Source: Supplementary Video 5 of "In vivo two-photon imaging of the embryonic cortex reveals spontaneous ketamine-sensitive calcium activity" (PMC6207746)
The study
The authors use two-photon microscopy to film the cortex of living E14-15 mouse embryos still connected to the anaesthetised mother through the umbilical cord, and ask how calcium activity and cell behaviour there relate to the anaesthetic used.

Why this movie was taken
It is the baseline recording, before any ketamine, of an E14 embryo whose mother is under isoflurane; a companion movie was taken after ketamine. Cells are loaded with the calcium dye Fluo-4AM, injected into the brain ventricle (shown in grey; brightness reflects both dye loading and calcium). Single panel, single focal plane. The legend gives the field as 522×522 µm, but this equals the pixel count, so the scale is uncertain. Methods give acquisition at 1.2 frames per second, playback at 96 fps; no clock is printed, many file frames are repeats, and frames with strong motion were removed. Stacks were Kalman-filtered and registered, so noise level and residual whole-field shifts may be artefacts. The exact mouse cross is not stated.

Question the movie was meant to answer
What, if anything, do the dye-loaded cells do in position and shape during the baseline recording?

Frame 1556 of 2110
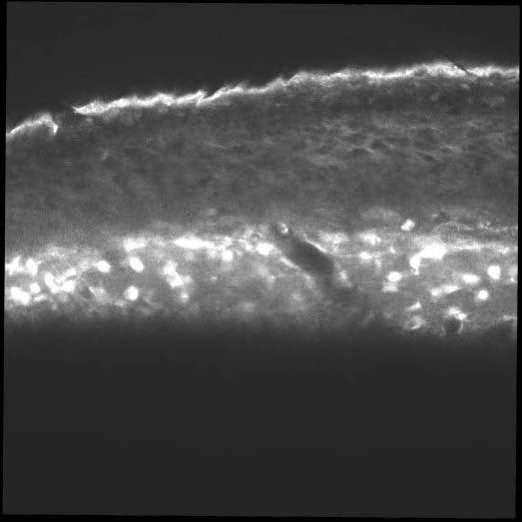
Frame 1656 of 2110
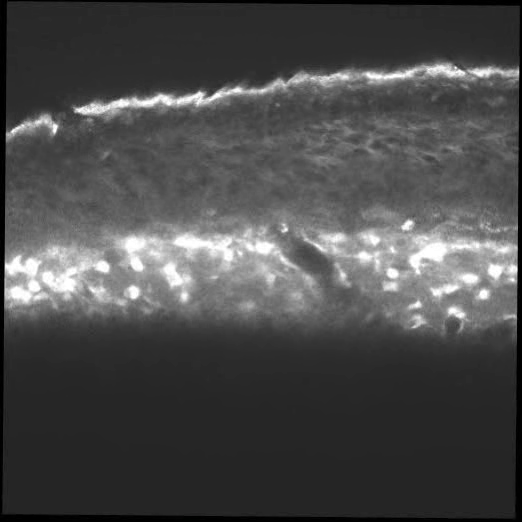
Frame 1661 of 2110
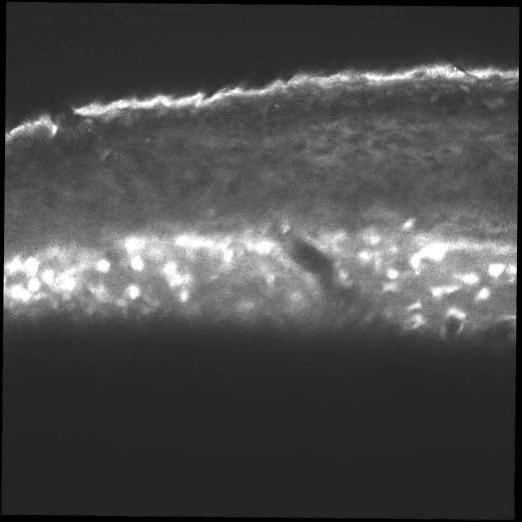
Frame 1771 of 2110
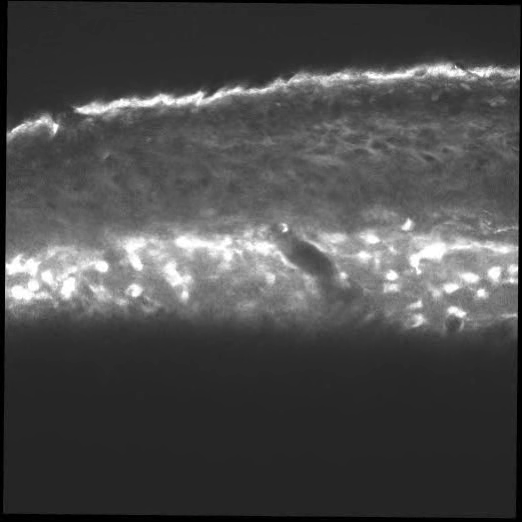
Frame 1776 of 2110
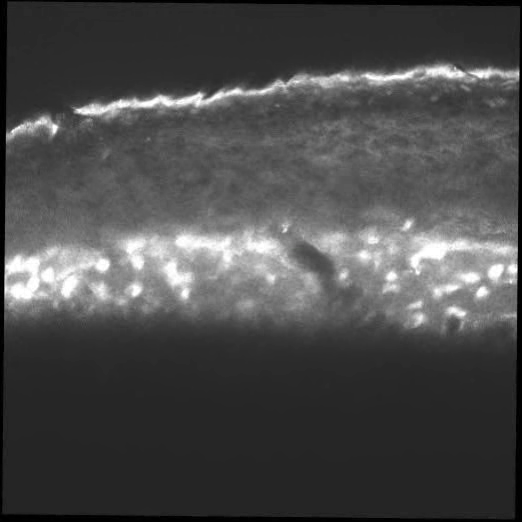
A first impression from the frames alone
The same local patch of cells flares twice with nearly the same outline. Frames: one patch brightens quickly near 1521 and again near 1609. Each time it starts at one spot, spreads toward the vessel over about ten soma areas, and fades more slowly. Neighbouring somata, outer strands and the vessel stay sharp, and neither rise coincides with a depth slip. Knowledge: gap junctions and depolarising GABA or glutamate can synchronise calcium in small groups of immature cortical cells. Inference: this is the only calcium-like event that stands apart from focus changes. It is either a small coupled domain or one cell with a wide arbor, active before any ketamine. Two events do not establish a rhythm.

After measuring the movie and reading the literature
One patch of embryonic cortex flares twice
In one live mouse embryo's cortex, one patch about ten cell bodies in area brightened quickly and faded slowly twice with nearly the same outline, most likely the small local calcium events that the source paper already describes.

At embryonic day 14 the outer cortex holds some of the first young neurons, and the source paper asks what their calcium does under different anaesthetics. In the baseline movie, posted for cell movement, one patch at the outer edge of the dye-loaded band lights up strongly twice. The patch gains about 36 grey levels each time against noise of 0.33, rising from half height to peak in about ten file frames and falling back by half in 18 and 27. The lit areas overlap by 79%, and their maps correlate at 0.90, against 0.29 for quiet periods and 0.37 elsewhere. The rest of the field barely changes. Neither steep rise comes with a shift or loss of sharpness, although the faint foot of the second overlaps recovery from a focus slip. No other rise in the movie is as large.

This is two events in one patch of one embryo, and none of the five other movies opened shows a clean repeat. Several parts of the first reading do not hold. The flare does not travel toward the vessel. It may start near its upper-left centre, but timing differences are about one sampling step and repeat only moderately. Single round cells also brighten near frames 817, 921 and 1161, though drift could explain them. A weak third rise near frame 1709 is doubtful.

What is seen is a local, repeated brightening. That it is calcium is inferred, as there is no control dye. The likeliest source is a small group of immature cells active together, since the amplitude and ten-soma area fit the paper's own numbers, and the width does if one file frame is one acquisition. A single branched cell remains possible: the patch lights nearly at once, and saturated pixels hide its centre. Cell type, and any role of gap junctions, GABA or NMDA receptors, is untested.

The paper already reports this class of event. Figure 3 shows a compact flare, with the same cells firing again minutes later, and the text suggests gap junctions as the route. Neither text nor the figures viewed mention this patch. What remains new is small: the patch starts about 150 px from the visible vessel, and it fires again after 88 file frames. Vessels above or below the plane are unseen, so this does not contradict the paper.

The after-ketamine companion shows no flare, and a planted one is found at half strength, but the movie is too short to say anything about ketamine. Videos 2 and 3 are dominated by movement. The finding is sound but ordinary for this preparation.

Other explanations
1. One cell with a wide arbor, or two or three cells with processes: about 22%. For: near-simultaneous onset, same outline. Against: filled area about 70 by 40 px with separate maxima that decay differently. The thin thread at its right in flare 2 is weak evidence, since similar threads appear elsewhere in the post-slip difference maps.
2. Meningeal, perivascular or other non-neuronal surface cells: a question of cell type, open under both readings above. For: outer edge of the band. Against, weakly: PMC10455361 saw no spikes or waves in meninges, but measured only autofluorescence.
3. Focus slip or registration artefact: about 3%. For: foot of flare 2 overlaps recovery from a slip. Against: flare 1 is 64 frames from any slip with the same outline; neighbours unchanged; other slips do not do this.
4. Kalman filter as cause: under 1%; it may lengthen the rise and fall.
5. Laser-evoked wave: about 3%. Laser pulses evoke waves in this preparation, but with local high-power irradiation (PMC4701926).

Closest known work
Nearest: PMC6207746 (source; opened). Same: preparation, age range, dye, compact local flare, recurrence in the same cells. Differs: starts beside a vessel, intervals of minutes, another field. Left as new: only that one more such patch lies unreported in Video 5, with an interval of 88 file frames and no visible vessel beside it.
PMC4701926 (opened at passages): same group, waves evoked by laser in cortical plate, reduced by suramin. Differs: evoked.
PMC10455361 (opened at passages): E15 hemisphere explants, spontaneous Cajal-Retzius spikes of about 0.6 min, 4.7 per hour. Differs: ex vivo, single cells, GCaMP6s.
PMC12364939 (opened at passages): review; sparse activity in vivo from E14, local columnar domains at birth. Differs: local domains later.
PMC13556013 (abstract only, not opened): Cajal-Retzius network integration.

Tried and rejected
- Spread toward the vessel: no consistent left-right trend.
- Onset order from all pixels (rho 0.63): biased by clipped pixels; without them 0.47 by pixel and 0.50 by block.
- Focus, shift and slip as cause.
- Large events in Videos 2, 3 and 6 as repeats: paired gain and loss, or edge bands, typical of movement; some Video 2 glow may be calcium but cannot be separated.
- A cell moving into the patch: resting texture unchanged.
- Ring-like brightening at (133,292) from frame 1533 as a late-joining cell: it looks like a shifting rim of a saturated cell, so not counted.
- Rhythm: one reliable interval cannot test it.

